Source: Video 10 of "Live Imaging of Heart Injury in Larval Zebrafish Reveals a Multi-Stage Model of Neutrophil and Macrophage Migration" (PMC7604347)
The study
The authors use a laser to make a localized injury at the ventricular apex of the heart in living, anaesthetised zebrafish larvae 3 days after fertilization. They follow two innate immune cell types, neutrophils and macrophages, and compare this injury with tail fin transection.

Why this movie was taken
It is part of the description of how individual neutrophils behave at the injured heart. The larva is Tg(myl7:GFP;mpx:mCherry): heart muscle is green (myl7:GFP) and neutrophils are magenta (mpx:mCherry). It is a single panel of a laser-injured larva, with no uninjured control alongside. Imaging is by light sheet microscopy synchronized to the heartbeat, so the beating heart appears still. Each frame is a maximum intensity projection of a 3D stack (planes 1 µm apart); by the methods, stacks were taken every 3 min. The printed clock gives hours post injury (hpi), from 1.00 to 13.25. Scale bar 50 µm.

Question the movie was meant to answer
After a laser injury to the ventricle, do neutrophils come onto the heart, and if so when, where, and how do they behave over the following hours?

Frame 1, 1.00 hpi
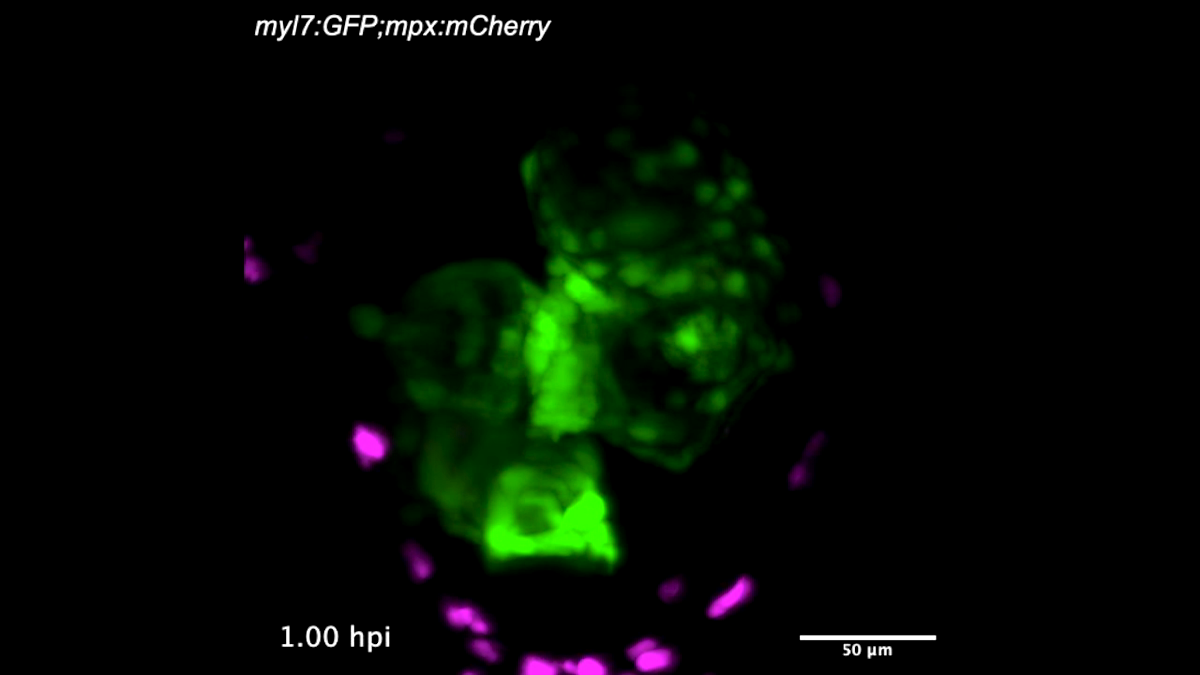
The larval heart is a muscular pump with two chambers, atrium and ventricle, hanging in a fluid-filled pericardial cavity. myl7:GFP marks its cardiomyocytes, and mpx:mCherry marks neutrophils, the fast-moving phagocytes that usually arrive first at damaged tissue. In other wounds, dying cells and stressed neighbours release signals such as hydrogen peroxide, ATP and chemokines that draw neutrophils in. Here they must also get onto a continuously moving organ. The experiment asks whether killing a small patch of ventricular apex recruits them, and whether they then stay, patrol or leave.

At 1 hpi, neutrophils are near the heart but not yet on it. About a dozen lie around it, most in an arc beyond the brightest myocardium, probably in or near the pericardial wall. The closest sits roughly 15–20 µm from the heart's margin, and none clearly overlaps the muscle. Some are elongated, as crawling neutrophils often are, but one frame cannot show movement. Without an uninjured control, this arc could be early recruitment or a resident population.

The bright, abruptly ending myocardium nearest the arc, with a dim centre, may border the lesion, but GFP brightness also depends on muscle thickness and overlap in projection, so I hold that provisionally.

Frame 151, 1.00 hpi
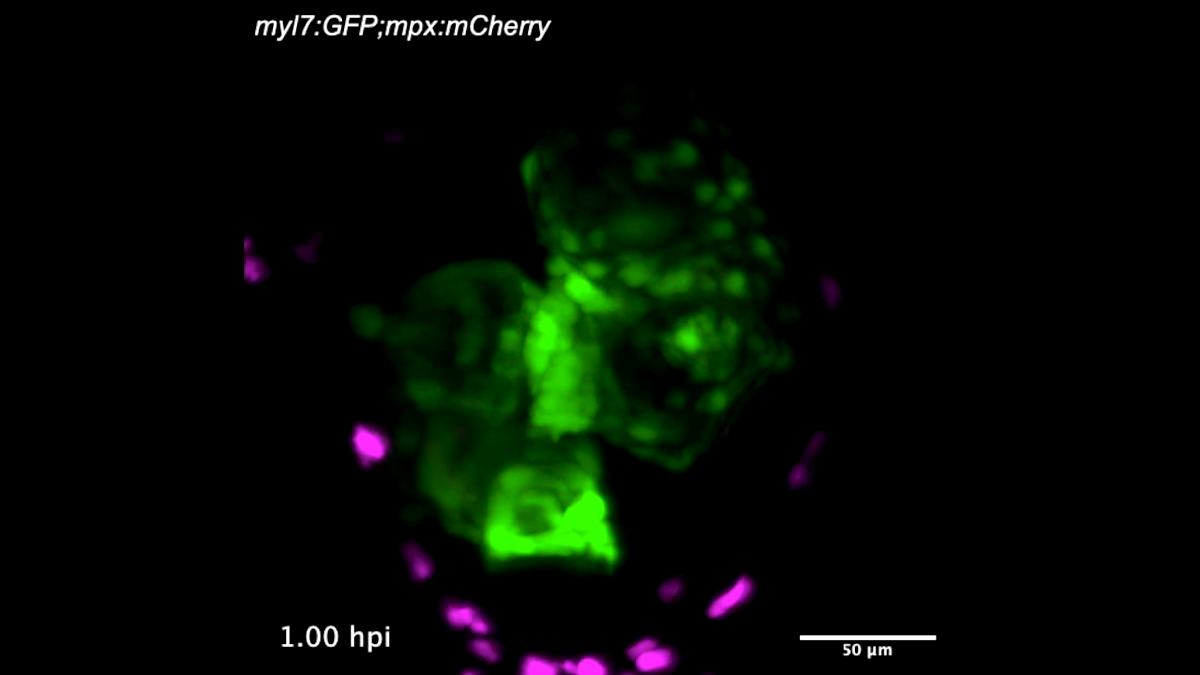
No biological time passes here: the clock stays at 1.00 hpi and every neutrophil and cardiomyocyte is unchanged. What is new is the authors' mark for the lesion, on the faint side margin of the ventricle. The bright, abruptly ending myocardium is therefore not the wound edge, as I had tentatively suggested. It is more likely the outflow end of the ventricle, where myl7-expressing muscle gives way to the arterial pole.

This changes how the neutrophils read. One mpx:mCherry-bright, compact cell sits only about 15 µm from the marked apex, while most of the arc lies nearer the presumed outflow end. The arc therefore isn't centred on the injury, which weakens the case for it being early recruitment, though cells could be gathering there before crossing. The dim, indented muscle at the mark fits cardiomyocyte death, but laser bleaching of GFP could look similar.

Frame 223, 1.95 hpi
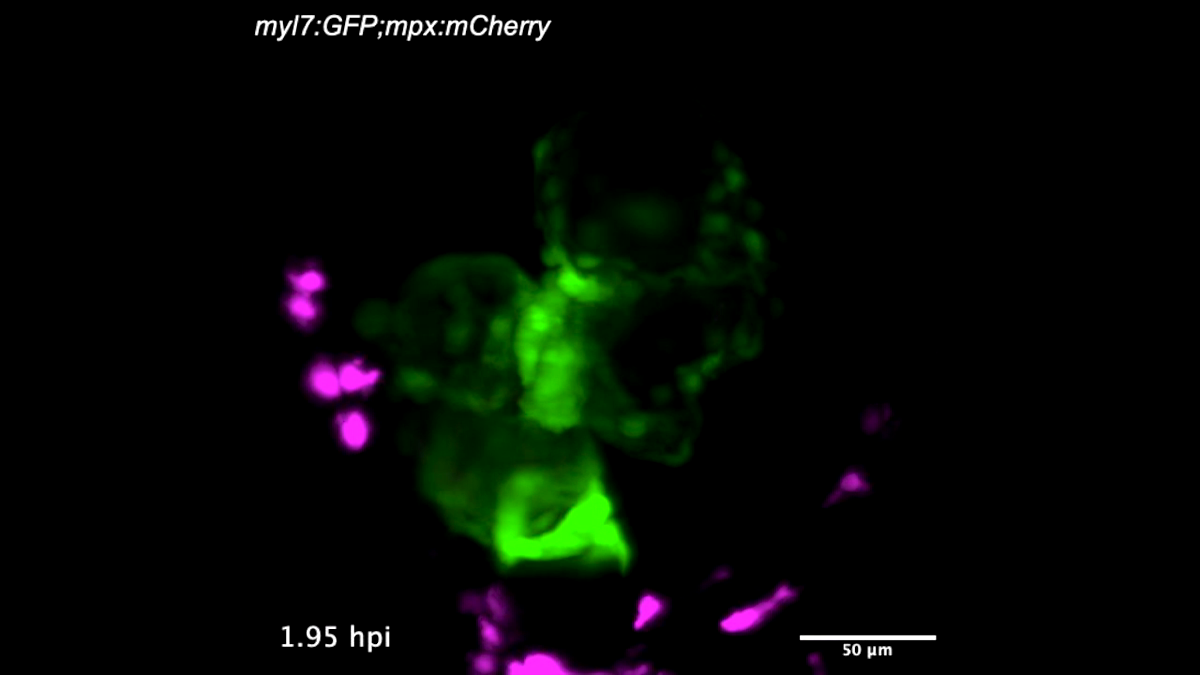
Neutrophils have gathered beside the injured apex, and one has crawled onto the ventricle and back. From 1.20 to 1.40 hpi about three or four mpx:mCherry-bright cells appear on the apical side, first toward the end away from the outflow and then closer to the muscle, so these early arrivals do not simply spread from the outflow-end arc. At 1.40 hpi an elongated cell points at the ventricle. From 1.45 to 1.75 hpi a neutrophil overlaps the chamber in all seven views, moving roughly 25–30 µm in from where it entered, changing shape, then lying near the margin again by 1.75 hpi. Most steps are 6–7 µm per 3 min, a crawling pace and far too orderly for cells swept past in blood. Projection cannot prove it touched muscle, or exclude a swap between views, but one exploring cell fits best.

By 1.80 hpi a chain of neutrophils lines the apical side, and about five cluster there at 1.95 hpi; in other wounds clustering neutrophils release leukotriene B4 that draws in more (PMC7372224). This local gain favours recruitment, although many cells remain beyond the outflow end. The visitor's departure suggests arrival need not mean retention. Brief clusters of spots over the atrium at 1.10 and 1.40 hpi vanish by the next view, as blood-borne cells would.

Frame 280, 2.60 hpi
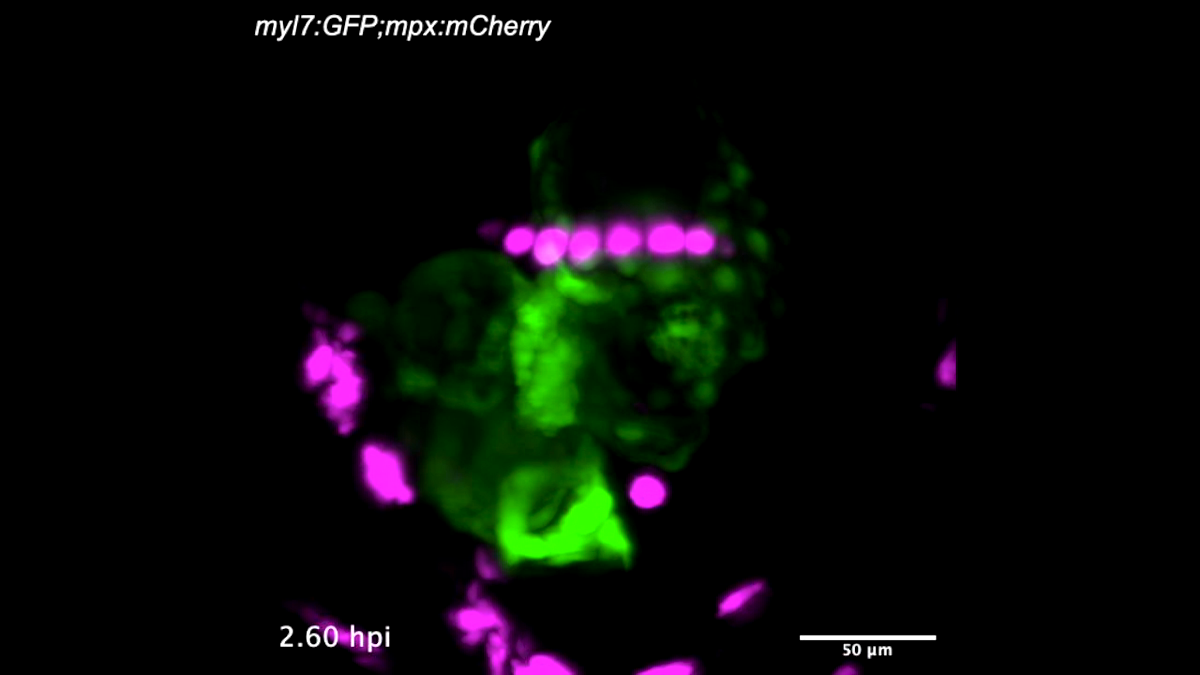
Neutrophils are filling in the route between the outflow-end group and the apex, but none has settled on the ventricle. One elongated mpx:mCherry-bright cell probably shows the direction: it leaves the outflow-end group at 2.10 hpi and lies about 15 µm and then another 10 µm closer to the apex at 2.15 and 2.20 hpi, some 4 µm/min along the ventricular side. By 2.40 hpi cells form a near-continuous chain there, and by 2.60 hpi one lies only a few micrometres from the muscle. This fits crawling along the pericardial wall toward the wound, though other cells could also move the other way.

The cells over the heart behave differently: they appear over the ventricle at 2.05 and 2.40 hpi and over the probable atrium at 2.15 hpi, and none can be followed into the next view. Unlike the visitor that stayed over the ventricle through seven views, they are probably neutrophils carried in blood or pericardial fluid. The evenly spaced row at 2.60 hpi, its spots about 11–14 µm apart, may be one such cell captured repeatedly as it drifted during the stack, so it should not be counted as six arrivals.

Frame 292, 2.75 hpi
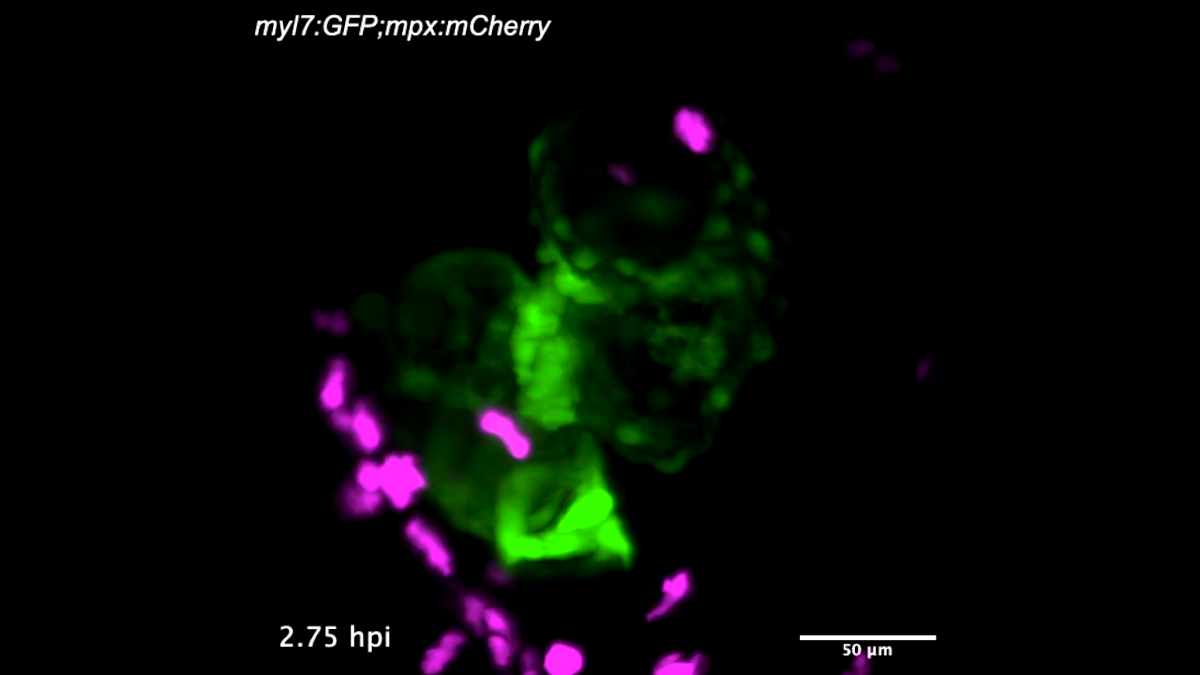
Neutrophils are closing up along the ventricular side again, with the nearest now at or almost at the muscle margin. At 2.60 hpi they formed two separated groups. From 2.70 hpi an elongated cell bridges the gap to the outflow-end group, and by 2.75 hpi about six form a broken chain from near the apex. Their persistence between views and elongated shapes fit crawling along the pericardial wall, but the direction of travel is still uncertain.

Over the heart, the row has gone. At 2.65 hpi about eight mpx:mCherry-bright spots lie scattered over the probable atrium, and most are gone or faint by 2.70 hpi, as expected if a few blood-borne cells were captured repeatedly while moving during the stack.

The ventricle differs: signal stays near its outflow end in three successive views, ending as one elongated cell about 17 µm further into the chamber. That could be a neutrophil that attached and began crawling, inside or on the wall, or successive passers-by. It isn't at the marked lesion.

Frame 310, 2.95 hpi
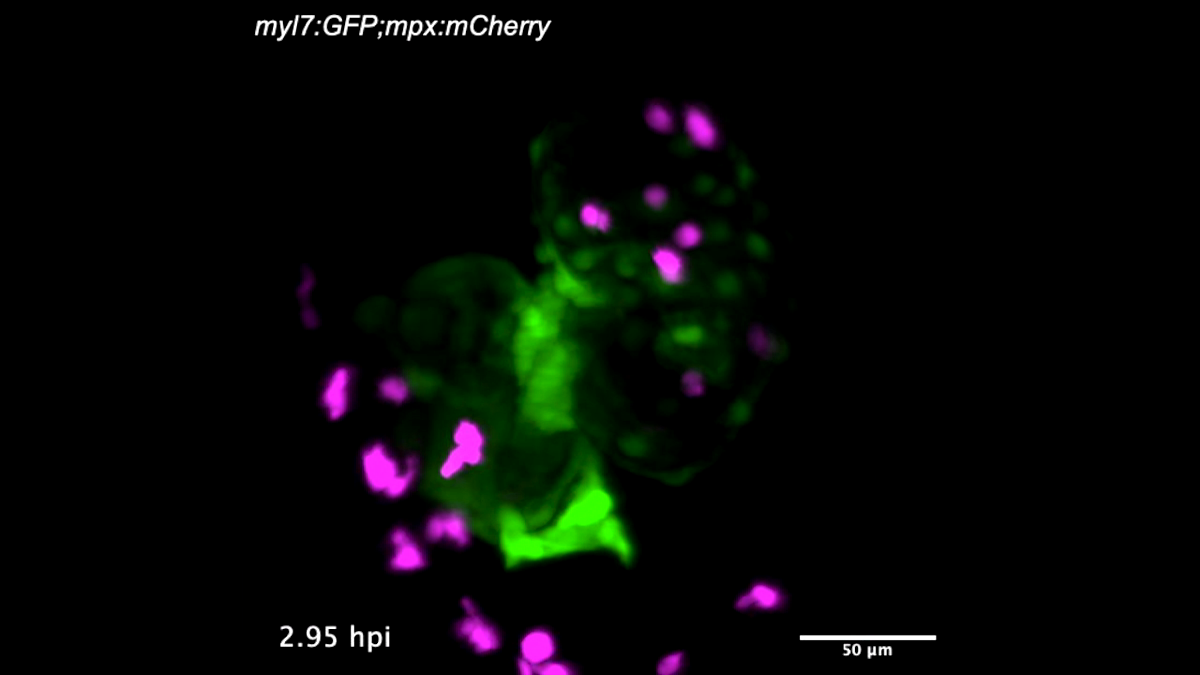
A neutrophil now appears to leave the chain and move onto the ventricle. Two mpx:mCherry-bright cells press against the chamber margin at 2.85 hpi. Probably one of them straddles the margin at 2.90 hpi, then lies stretched about 13–15 µm inside it at 2.95 hpi. Steps of roughly 8–9 µm between views suit a crawling neutrophil, unlike the abrupt appearances over the heart seen earlier. It could be climbing the outer surface, but projection cannot exclude a path above or below the muscle. It is still outside the marked lesion, though a fainter neighbour has drawn closer to the apex.

The elongated ventricular cell at 2.75 hpi is gone by 2.80 hpi, weakening my suggestion that it had attached, though it may have returned to the margin.

Spots cluster at the probable atrium's far end, then scatter over it, again fitting moving cells captured repeatedly. The outflow muscle's abrupt shape change probably reflects a different captured heartbeat phase, not muscle loss.

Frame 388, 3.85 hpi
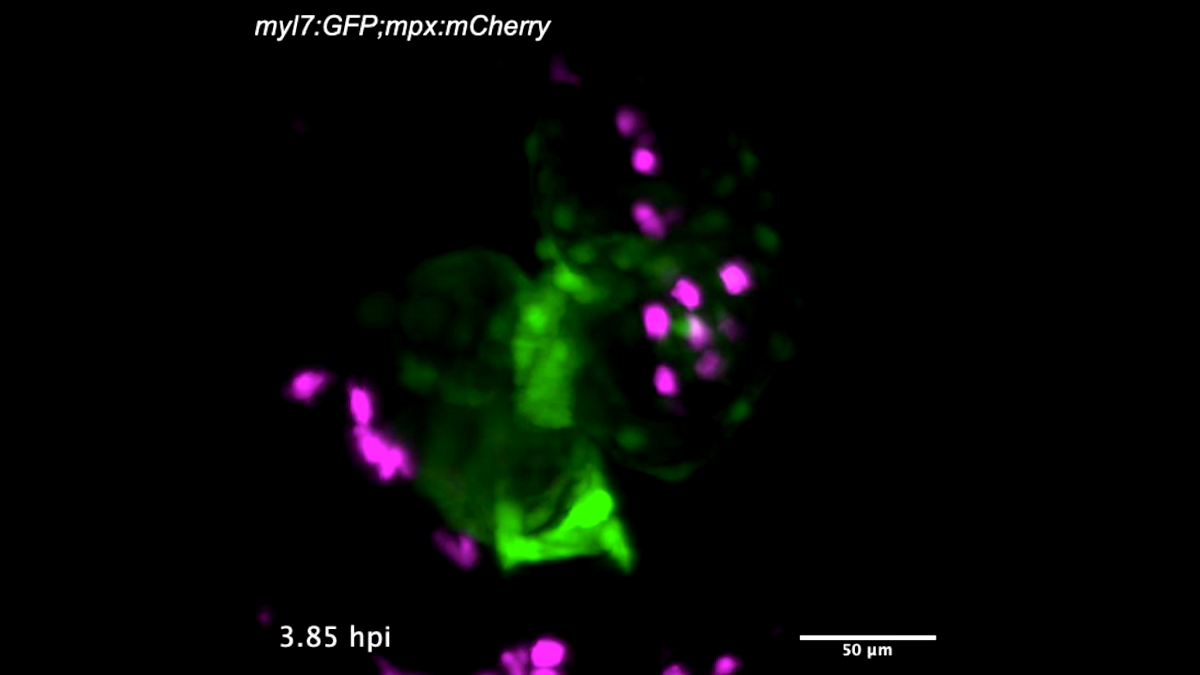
Neutrophils keep patrolling beside the injured ventricle, but they neither build up nor settle on it. Roughly four to seven mpx:mCherry-bright cells hold the apical side throughout, regrouping from view to view. At 3.70 hpi they form a loose chain, and by 3.85 hpi several are packed together, the innermost within a few micrometres of the muscle. Crawling along the pericardial wall, with wound signals holding cells nearby, would probably produce this steady, shifting group.

The neutrophil that climbed onto the ventricle makes a real but short visit. It is over the chamber in every view from 2.95 to 3.15 hpi, moving on by about 7, 3, 2 and then 1 µm per 3 min, so it slows as a crawling cell can and blood-borne cells would not. Its signal shrinks as it slows and is gone at 3.20 hpi. It may have moved beyond the imaged depth or been carried off; its stay was about a quarter of an hour, about 30 µm in from the margin and not at the marked lesion.

Other cells over the heart are different. At 3.40 hpi, spots appear together over the probable atrium, ventricle and outflow muscle, the route blood takes, then mostly vanish. The string running into the atrium at 3.85 hpi also fits circulating cells caught repeatedly.

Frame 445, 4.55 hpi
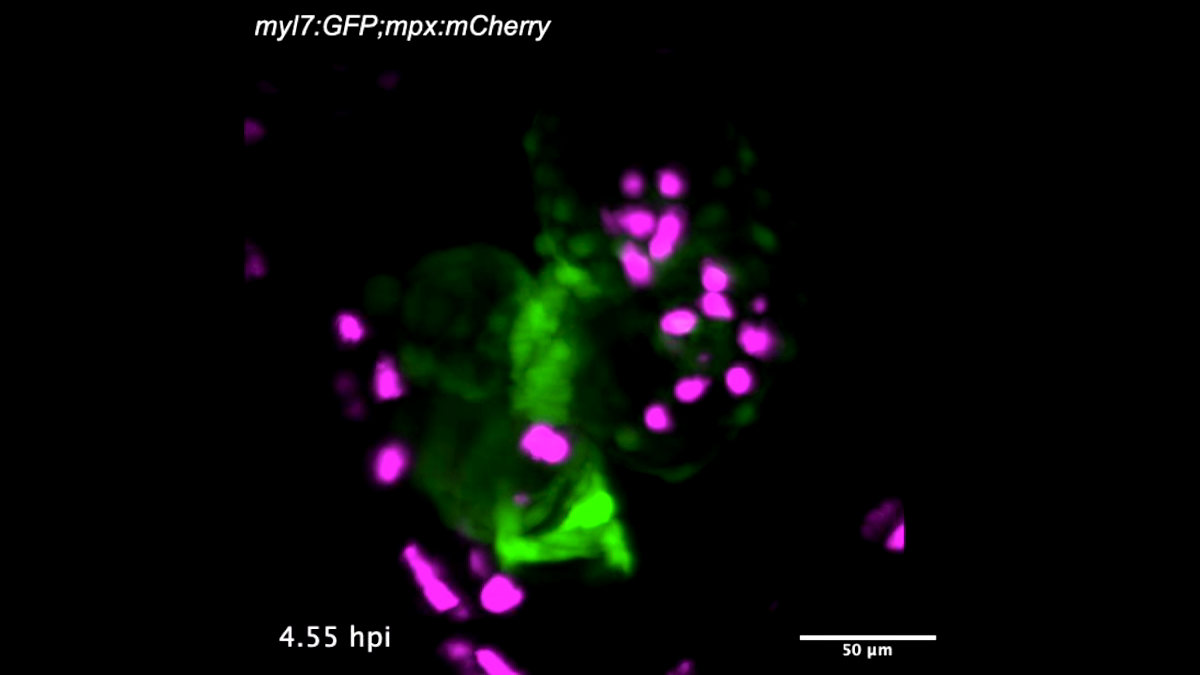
Neutrophils keep moving along the apical side of the ventricle without accumulating there or settling on the muscle. The packed group at 3.85 hpi shifts along the margin by 4.10 hpi, is spread into separate rounded cells at 4.20 hpi, and forms a chain again by 4.40 hpi. Three spaced cells remain at 4.55 hpi, so wound signals are probably holding a changing local population rather than fixing cells to the lesion.

Over the ventricle, mpx:mCherry recurs near the inner end of the bright muscle band at 3.95, 4.10, 4.30, 4.40 and 4.55 hpi, roughly 50 µm from the apical margin. It is absent at 4.20 hpi and varies from one spot to several, so repeated passage in blood explains it better than one attached cell. Atrial spots likewise surge, fade and return.

Near the outflow end, a rounded and a stretched neutrophil now lie close to the heart. Surrounding cells also shift at about 4.40 hpi, so the heart may have moved relative to its surroundings; this isn't clear recruitment.

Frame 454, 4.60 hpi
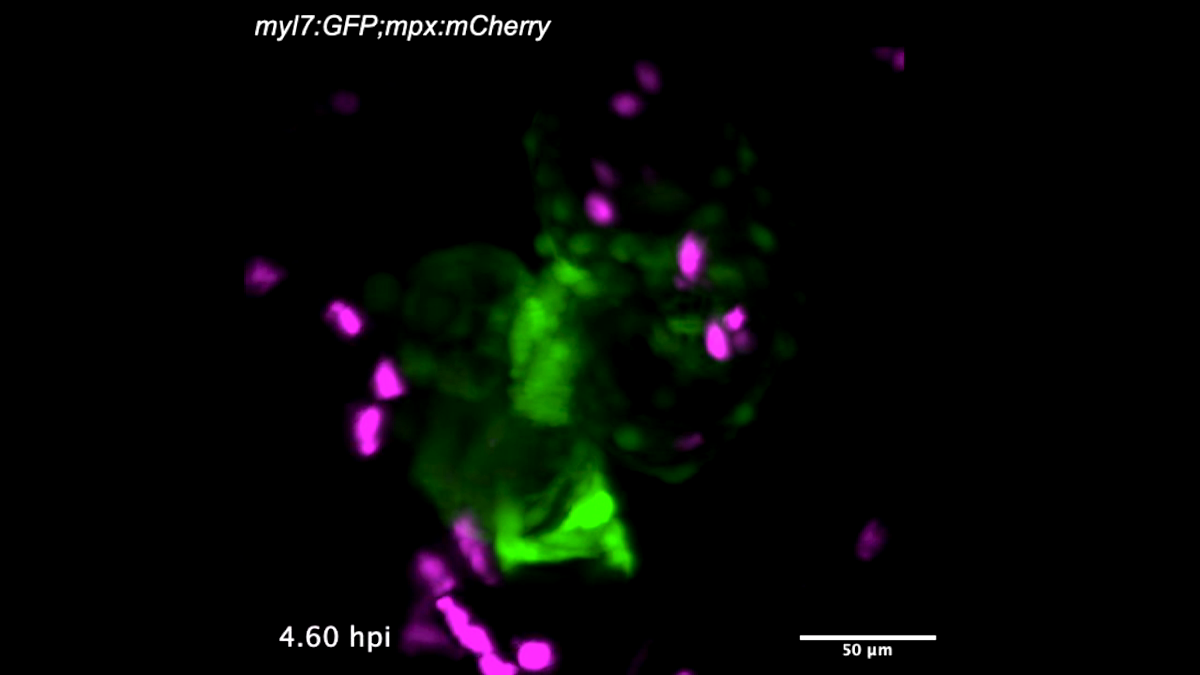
Two neutrophil populations separate clearly over these three minutes: cells outside the heart move at crawling pace, while those over the chambers turn over almost completely. Beside the apex, three mpx:mCherry-bright cells persist. The middle one, about 2 µm from the muscle edge, stays put, as it has since about 4.45 hpi; the outermost barely shifts, and the third appears to move about 15 µm toward its neighbour. That is roughly 5 µm/min, a plausible speed for a crawling neutrophil, and it runs along the ventricle's side rather than onto it.

Over the probable atrium, about a dozen spots fall to a handful, and the bright signal at the inner end of the ventricular muscle band is gone. Loss this fast fits blood-borne cells being swept through, and argues against attachment there.

Near the outflow end, the neutrophils rearrange into a chain, and a dimmer, elongated one now lies along the heart's edge. It may be touching the heart, but it is well away from the lesion. The steady middle cell, some 15 µm from the lesion mark, is the better candidate for a neutrophil held at the injured side.

